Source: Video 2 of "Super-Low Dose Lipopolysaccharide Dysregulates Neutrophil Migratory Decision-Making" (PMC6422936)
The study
The authors use a microfluidic chip to place neutrophil-like cells between two competing chemoattractants and test how overnight pretreatment with different doses of lipopolysaccharide (LPS) affects their migration. The cells are dHL-60, human promyelocytic leukemia HL-60 cells differentiated with DMSO.

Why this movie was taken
It is the super-low dose condition (1 ng/mL LPS overnight); companion movies show unstimulated and 100 ng/mL cells. Cells (blue, Hoechst nuclear stain) are loaded in the central vertical channel. Narrow channels (10 × 10 µm in cross-section) with ladder-like mazes lead to a reservoir with fMLP (10 nM, left, green) and one with LTB4 (100 nM, right, red). Green and red are fluorescent dextrans added to visualize the gradients. Bright-field and fluorescence are merged, 10x objective, one image every 2.5 min for 5 h; printed clock in h:min. Scale bar 500 µm.

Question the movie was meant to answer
Where do the pretreated cells go over time when offered both attractants, and how do they move through the channels?

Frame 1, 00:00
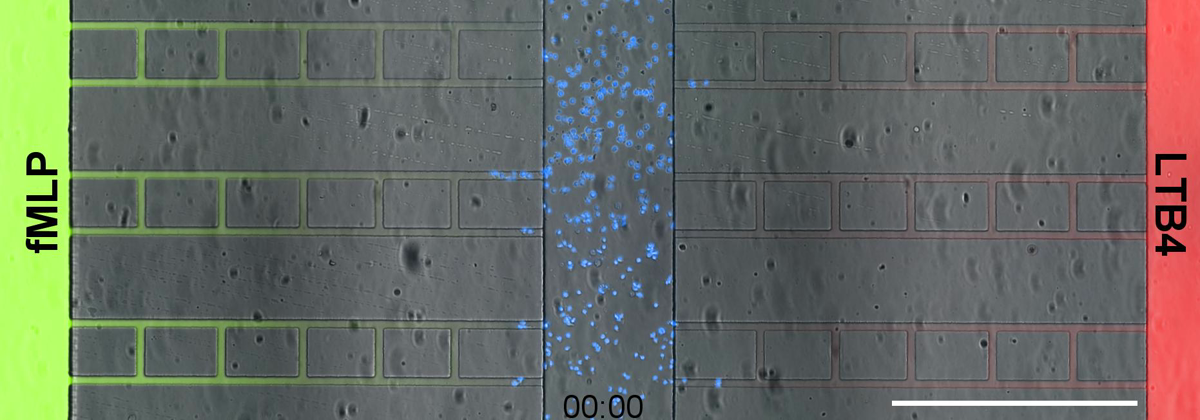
The cells are dHL-60, neutrophil-like cells that steer by comparing attractant levels along their length. They sense fMLP, a bacterial-type peptide, mainly through FPR1, and LTB4, a lipid that neutrophils use to recruit one another, through BLT1. Both are Gi-coupled receptors that drive actin-based protrusion at the front while myosin contracts the rear. In other work, neutrophils facing both cues usually favour end-target signals such as fMLP over intermediary ones such as LTB4. LPS acts through TLR4 and can alter this responsiveness; the test here is whether an overnight super-low dose changes which cue the cells follow, and how persistently they move through channels narrow enough to confine them.

At the start, most cells are still in the central channel, where many look round and some sit in clumps, so there is little sign yet of a polarized population. A few have already entered the ladders: a short file and several others on the fMLP side, and fewer on the LTB4 side. They may be early responders, but loading flow could also have pushed them in, so this is not yet a preference. Both dextrans fade from reservoir toward centre, consistent with opposing gradients, although the smaller attractants probably diffuse faster than their tracers.

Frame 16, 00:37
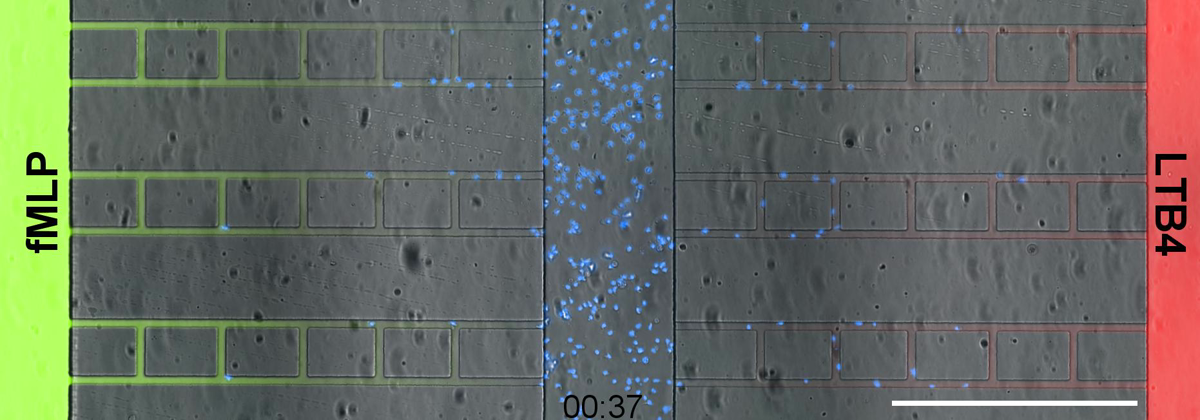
The cells are now crawling actively in both directions, and the early lead on the fMLP side has reversed. Entry into both ladders rises over roughly the first 10 minutes, reaching about 30 cells toward fMLP. Occupancy there then falls back while cells keep accumulating toward LTB4, leaving about 37 against fewer than 20. The front cells on each side have covered about 650–700 µm, or nearly 20 µm/min, a typical neutrophil pace. Cells also spread along the channels and into the rungs, which favours active migration over loading flow.

Entry alone is weak evidence of attraction: in the companion movie of 1 ng/mL LPS cells without attractant, about 20 cells occupy each side by this time. The LTB4 count stands above that level; the fMLP count does not. The fMLP cells have not piled up near their reservoir, so some have probably turned back. One leader there crosses a rung to the opposite rail, a detour that gains little gradient. The tilt toward LTB4 could reflect its tenfold higher dose, or LPS priming that weakens fMLP's usual dominance; this condition alone cannot separate them. Most cells remain central, a few now elongated and probably polarizing.

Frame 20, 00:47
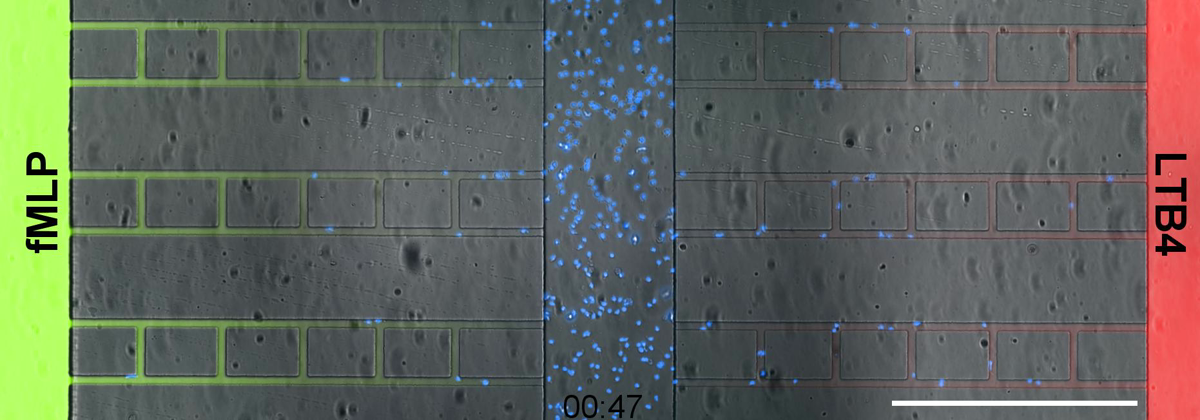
The leading cells now show two opposite behaviours: steady advance toward either attractant, and a clear turn-back. In the bottom ladder on the fMLP side, one cell runs about 200 µm up-gradient, at roughly 20 µm/min, and ends about 120 µm from the reservoir. In the middle ladder, the leader travels a similar distance back toward the centre at about the same speed. This supports the earlier guess of turn-backs and suggests its motility machinery is intact while its polarity has reversed. FPR1 desensitization or the pull of LTB4 could cause this; the frames cannot tell which.

Toward LTB4, the furthest cell has come within about 75 µm of the reservoir, while one close behind it has turned into a rung. Recruitment continues on both sides, with about 42 cells toward LTB4 and up to 30 toward fMLP, so the LTB4 tilt persists but has narrowed. Many fMLP-side cells cluster near the entrance, where new entrants, hesitating cells and perhaps returning ones mix.

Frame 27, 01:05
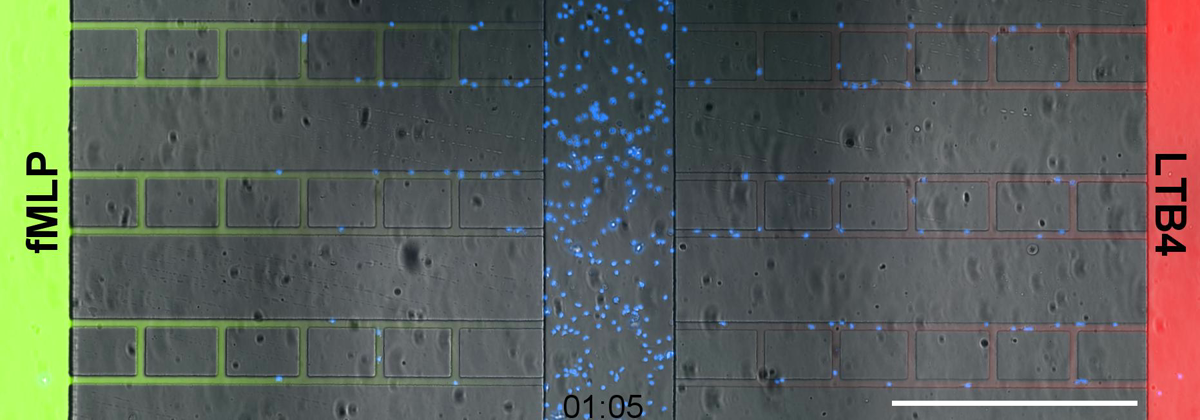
The first cells have completed the journey to both sources. The fMLP leader keeps its roughly 20 µm/min pace, reaches the reservoir by about 00:55, then lingers just inside for at least 5 min, probably because the attractant is nearly uniform there. A cell reaches the LTB4 reservoir edge by 00:50, and two more are inside LTB4 by about 01:02. Arrivals may be undercounted where bright dextran hides nuclei.

Recruitment still favours LTB4, with more than 50 cells in its ladders against about 33 toward fMLP. The difference is sharpest near the sources: the third of the maze next to LTB4 holds about 15 cells, while the matching third next to fMLP holds almost none. The fMLP group's entrance file loosens and moves outward, so those cells are not simply trapped, but one front cell seems to creep at only about 4 µm/min and others occupy rungs. Cells can therefore follow fMLP to its source, but fewer progress steadily. Weaker fMLP signalling, competing LTB4 or crowding could explain this.

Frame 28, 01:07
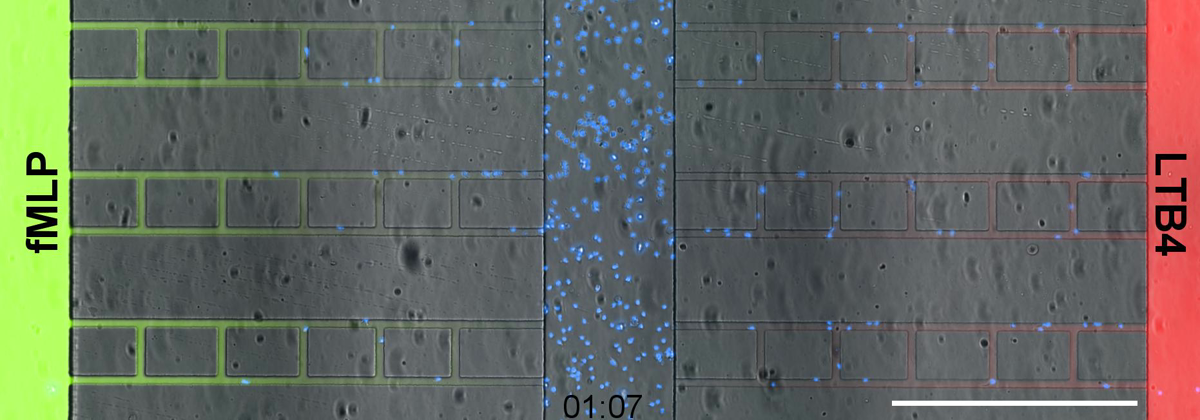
Over these 2.5 minutes recruitment barely changes, but the cells going toward fMLP split into fast and stalled groups. In the bottom ladder the two outermost fMLP-side cells advance: the leader gains about 70 µm (nearly 27 µm/min), and another covers about 50 µm to a rung. In the middle ladder the upper-rail file mostly holds position or slips slightly back, with only one clear, slow advance.

This refines the crowding idea. Queued cells may impede one another, but two well-separated cells further up the middle ladder also hardly move, so crowding cannot be the whole explanation. More likely, individual cells differ in polarity or fMLP responsiveness, or are caught between the competing cues.

The LTB4 side is mixed too. Several cells, mostly in the bottom ladder, gain about 50–70 µm toward the source, and one crosses a rung at a similar speed, but others gain little, turn into rungs or slip back. fMLP can therefore drive migration just as fast; the difference is how many cells sustain it. The early fMLP arrival still lingers in its reservoir.

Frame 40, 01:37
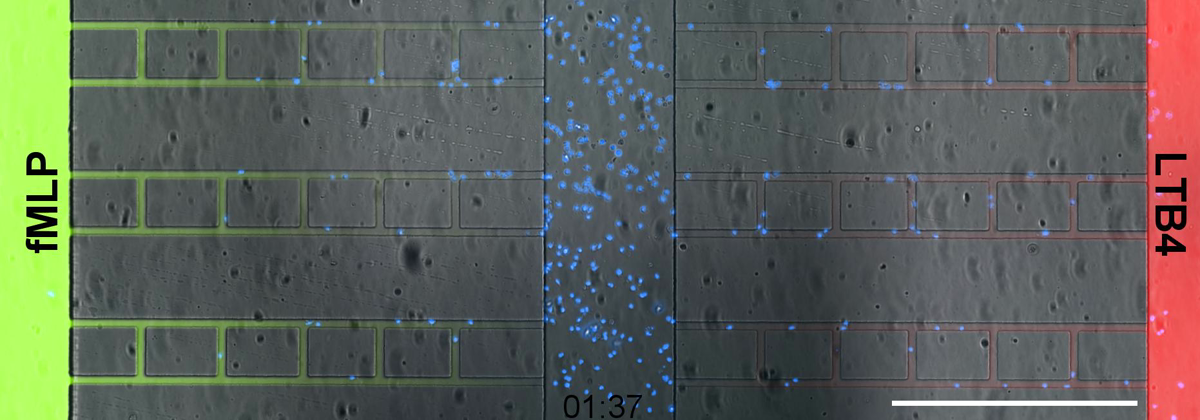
The LTB4 side now works as a through-route, while the fMLP side mostly holds its cells partway. Visible nuclei in the LTB4 reservoir rise from two to about fifteen, with many first appearing at channel mouths. The LTB4 ladders stay near 50 cells, so new entrants roughly replace those that finish. Many arrivals remain in view there, perhaps because the nearly uniform attractant gives little direction to leave.

The bottom-ladder fMLP leader keeps up about 23 µm/min and reaches the reservoir by 01:22, but it is the only clear new arrival. The middle-ladder leader gains only about 70 µm in 30 minutes, and the file near the centre barely progresses, although a few cells shift within it. In the top ladder, several cells bunch at a rung. Weak or desensitized FPR1 signalling, or a balance between cues, would explain stalling in well-separated cells; crowding may add to it. Ladder counts differ less (about 50 versus 38) than penetration: some 14 cells occupy the third of the maze nearest LTB4 and about two the third nearest fMLP, so the LTB4 bias shows mainly in completed journeys. Many cells still remain central.

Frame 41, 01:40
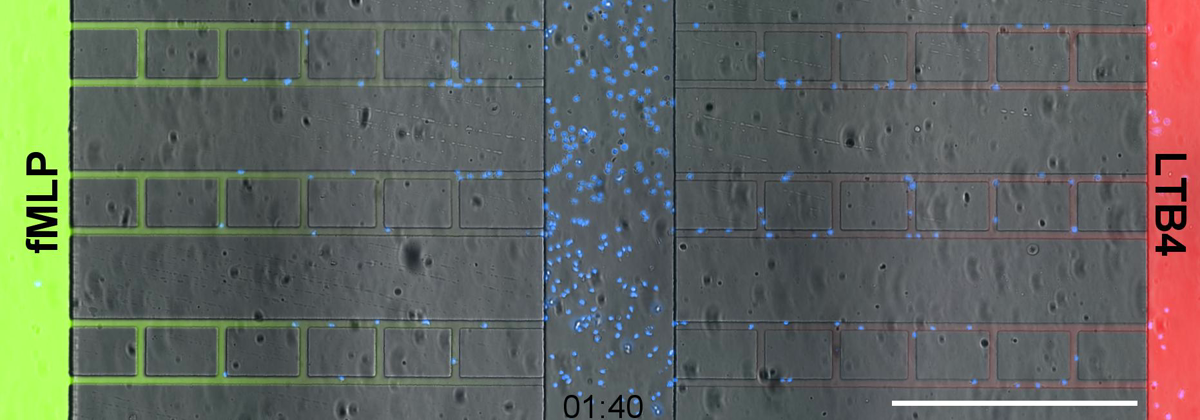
The fMLP-side cells are still motile but do not agree on direction, so little net progress builds up. In the bottom ladder, the front cell of the centre-side group gains about 40 µm (roughly 17 µm/min) and the next only about 12 µm. The cell behind them appears to back up about 28 µm toward the centre, and a fourth crawls a similar 40 µm along a rung, which buys little gradient. In the middle ladder, the front of the queue slips back about 10–15 µm while its rear closes up by about 20 µm, so the file compresses. A lone cell on the other rail advances about 25 µm, to a junction.

Cells therefore stall partly through cancelled or sideways steps, not loss of motility. Unstable polarity under a weak or contested fMLP signal would explain this; contact within the file may add to it. Recruitment to both sides and the LTB4 reservoir count of about fifteen barely change, too short an interval to shift the bias.

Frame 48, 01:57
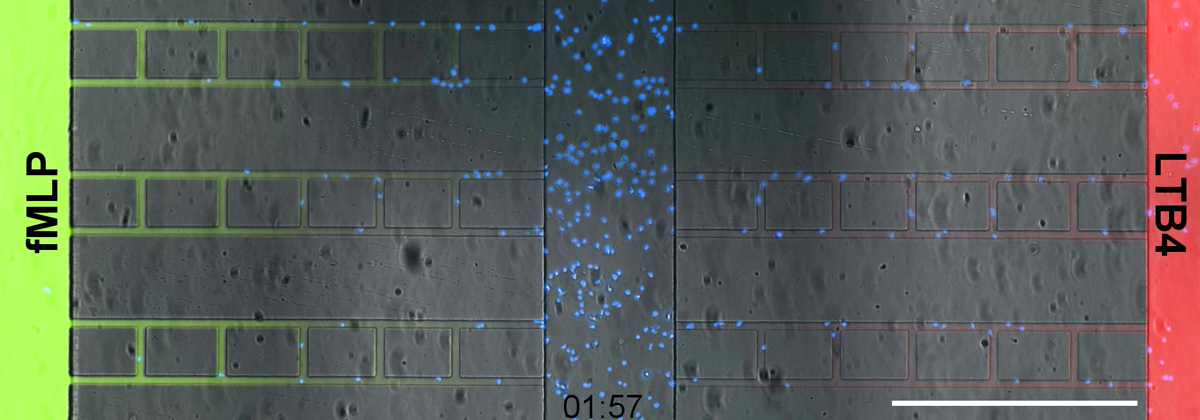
The fMLP side can still carry a cell to its source, but arrivals remain far commoner at LTB4. In the top ladder, the upper-rail leader runs about 430 µm in 17 minutes (roughly 25 µm/min), reaching the fMLP reservoir edge with one or two followers behind it. The middle-ladder leader stays within about 15 µm of its starting point, so cells a few hundred micrometres apart respond very differently, probably through differences in FPR1 signalling or polarity.

The middle-ladder queue is not a fixed plug, as I had implied: around 01:50 its front cells pass the junction and later one turns into the rung, while other cells refill the file. The top-ladder bunch likewise sends cells into its rung.

Toward LTB4, a loose group advances about 250 µm (near 15 µm/min) and closes up at a junction. That reservoir now shows about twenty nuclei, against one inside fMLP and one at its edge. Ladder occupancy looks similar on both sides, and similar again in the companion movie without attractant (about 42 per side), where no cells have visibly moved from the maze into a reservoir. Occupancy therefore reports exploration; the bias lies in completing the journey.

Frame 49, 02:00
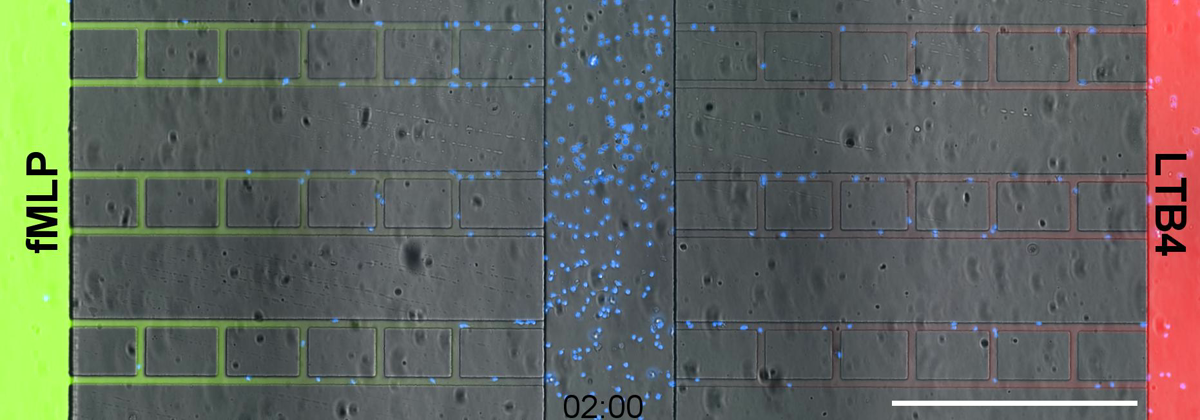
The crowded files on the fMLP side are breaking up, but only part of that motion carries cells up-gradient. In the middle ladder, the queue stretches from its front: the leading two cells gain about 30 µm (roughly 12 µm/min) to the junction, while the rear two barely move. A cell on the lower rail runs about 65 µm, yet one ahead of it slips back about 20 µm, and cells in two rungs crawl sideways. The top-ladder bunch also opens: at least one cell moves outward, while its new tail is either a cell backing up or a fast newcomer.

Release from the front fits crowding that passes down a file, but the middle-ladder leader remains stalled with free channel ahead. In the bottom ladder, a far-advanced cell appears to retreat about 55 µm, again suggesting unstable polarity.

On the LTB4 side, the top-ladder group loosens past its junction toward the source. Reservoir counts hardly change, so the bias stands.

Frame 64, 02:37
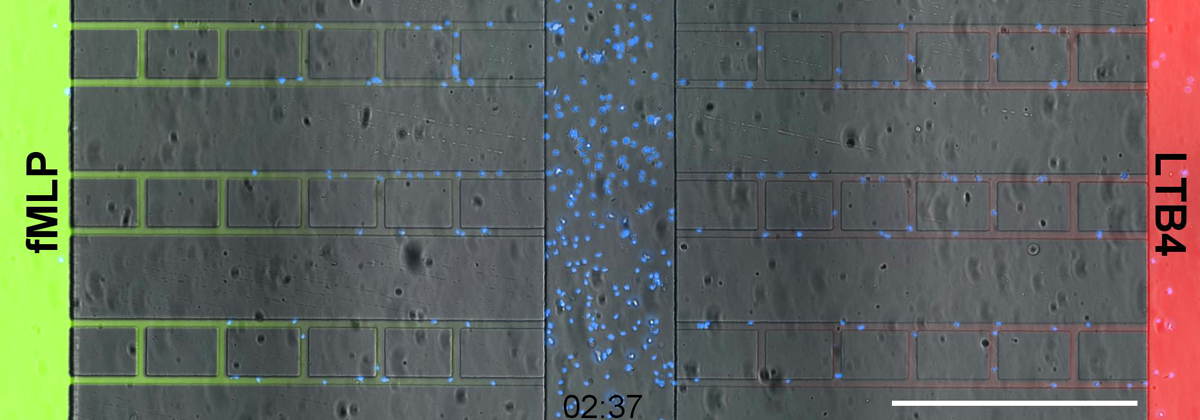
The LTB4 side is now showing the same hesitation I had linked mainly to fMLP, so my earlier "through-route" description was too clean. In the middle LTB4 ladder, a cell about 50 µm short of the reservoir stays put from about 02:12 to 02:37. In the top ladder, a cell that had come close to LTB4 backs about 100 µm until it meets others coming up, and one middle-ladder cell climbs a rung and then descends it. Journeys still finish, though: a lower-rail cell in the middle ladder covers about 300 µm and enters the LTB4 reservoir by 02:30, near 10 µm/min, about half the early pace. Receptor desensitization, flattening gradients or fatigue could each weaken steering after two hours; the steady dextran does not show how steep the smaller attractants' gradients remain.

On the fMLP side, the middle-ladder queue spreads outward along its rail, while top-ladder cells still bunch at the innermost rung. Only two or three nuclei sit in or at the edge of that reservoir, against about thirteen in LTB4, whose count has fallen as earlier arrivals leave view. Ladder occupancy is fairly close (about 50 against 60), so the difference in arrivals persists but is no longer clearly widening.

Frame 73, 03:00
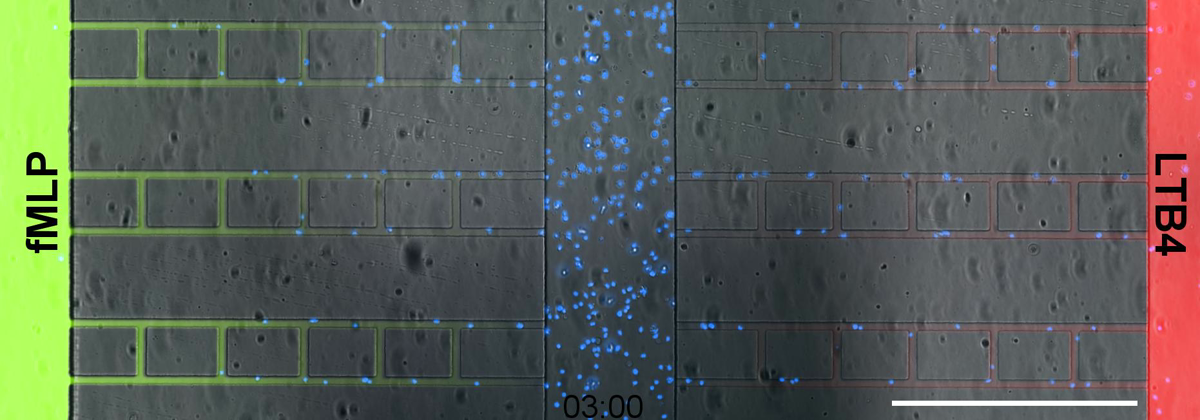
Migration on the fMLP side has become local back-and-forth movement with almost no net advance. In the bottom ladder, a new entrant runs about 80 µm from the centre in 5 minutes (roughly 16 µm/min), then slips back over the next 5 minutes. Two cells ahead of it end almost where they began. In the middle ladder, a lower-rail cell climbs a rung at about 10 µm/min to join the upper file, whose two rear cells stay put throughout. The most advanced cell, in the top ladder about 210 µm short of fMLP, appears to back up about 60 µm, meet its follower, then regain the ground. There is no clear new arrival.

The LTB4 side also fails to hold what it gains. Some cells stall, including a pair near the bottom-ladder entrance, and one leaves the source altogether: from about 02:52 a cell just inside the LTB4 reservoir re-enters the middle ladder and crawls about 45 µm back toward the centre. Inside the reservoir the attractant is nearly uniform, so it probably wandered out rather than being drawn away, although desensitized BLT1 or the pull of fMLP could contribute. Reservoir counts barely change (about thirteen against two), so the bias mostly reflects earlier arrivals.

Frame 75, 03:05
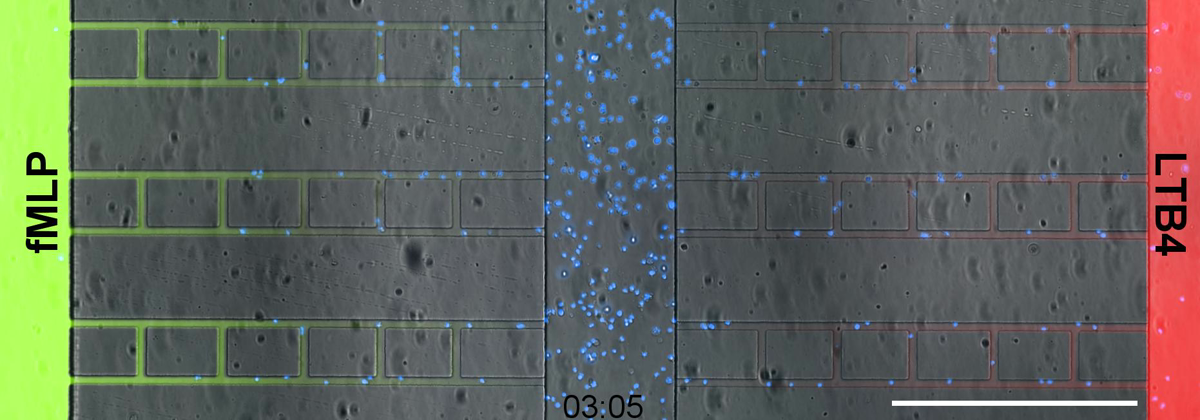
The fMLP-side cells can still make fast, directed runs, so my description of "local back-and-forth" with almost no net advance was too strong. In the middle ladder, a lower-rail cell leaves a rung junction and runs about 115 µm up-gradient, near 23 µm/min, while one beside it gains much less. Behind them, one cell appears to back up about 40 µm and meet an advancing cell at the next junction, where one turns into the rung. In the bottom ladder, the lower-rail leader gains about 45 µm, while two upper-rail cells slip back 20–45 µm. A top-ladder cell also retreats about 55 µm. Opposing polarity among neighbours, probably from weak or contested fMLP signalling, explains this better than fatigue.

Toward LTB4, one middle-ladder cell covers about 75 µm (15 µm/min) to close up behind a stalled pair, while a lower-rail pair drifts back roughly 30 µm. Neither reservoir clearly gains cells, so the arrival bias is unchanged.

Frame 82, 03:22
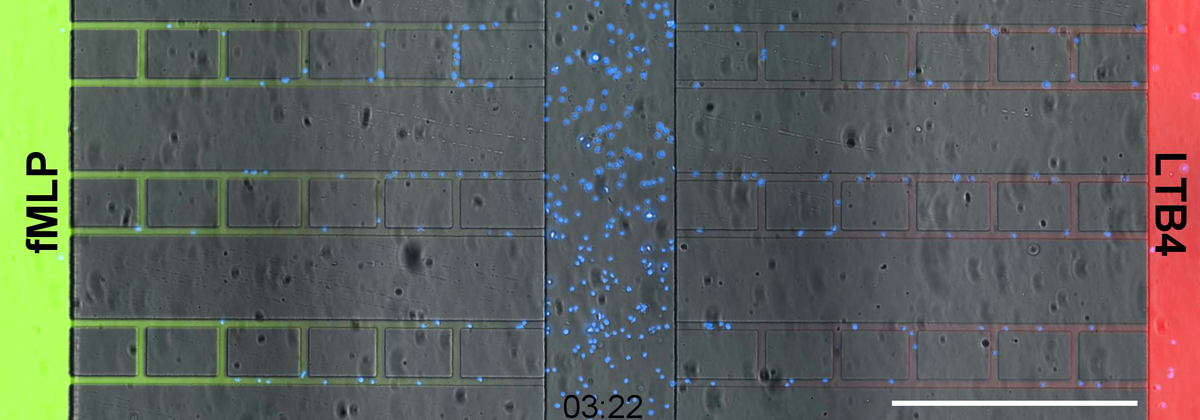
The cells near both sources are still motile but cannot hold a heading, and reversals are now as plain on the LTB4 side as toward fMLP. The lower-rail runner in the middle fMLP ladder keeps up roughly 23 µm/min to about 03:15 and comes within about 75 µm of the reservoir at 03:20. By 03:22 it has backed up some 60 µm. The cell behind it, which had gained over 200 µm, turns back in the same interval although the two are about 150 µm apart, so contact between them cannot be the trigger. The small group on the upper rail barely moves, and cells still fill the innermost top-ladder rung.

Toward LTB4, a pair on the middle ladder's lower rail splits: one cell holds while its partner, the cell that had left the reservoir, continues about 55 µm back to a junction. In the bottom ladder, one cell gains about 70 µm to reach a slow leader, another stays parked about 120 µm short, and a third backs up and enters a rung.

Reversals this close to either source probably reflect shallow gradients, receptor desensitization or spontaneous polarity switching, rather than attraction to the opposite cue alone. Neither reservoir clearly gains cells.

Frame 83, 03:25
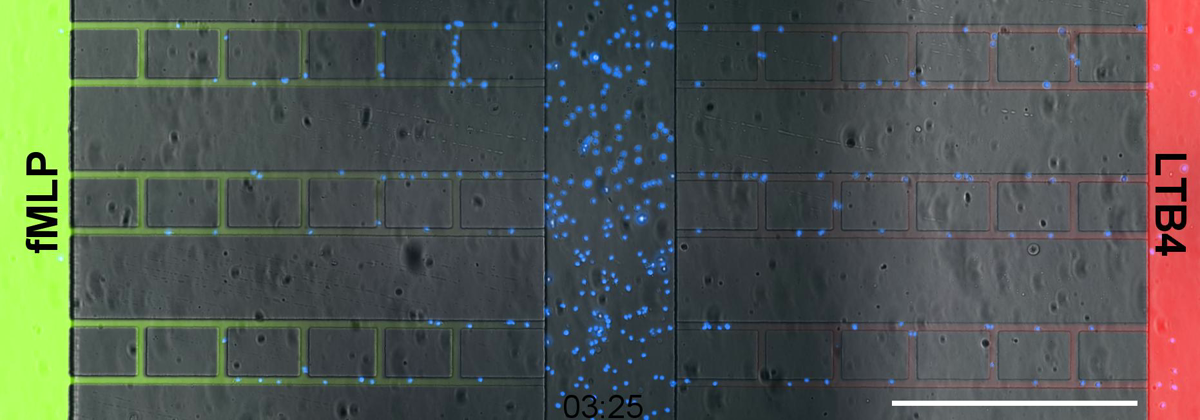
The fMLP-side cells near the centre mostly hold still, and the few that move go in both directions, so the population gains almost nothing. In the middle ladder, six of the eight upper-file cells stay within about 5 µm. The front two separate, one edging about 10 µm outward to the junction while the other slips back a similar distance. Nuclei here sit 20–50 µm apart, and because Hoechst hides the cell bodies, elongated neighbours could still be touching. Contact cannot explain the lower rail, though, where well-spaced cells also hold or drift back about 10 µm.

In the bottom ladder, a touching pair splits: one cell moves about 25 µm outward (near 10 µm/min) while its partner barely shifts. A cell ahead backs into its neighbour. Nearer fMLP, the middle-ladder runner appears to retreat another 60 µm, so its reversal persists; a lasting polarity switch is more likely than a pause.

Neither reservoir clearly gains cells, leaving the LTB4 bias unchanged.

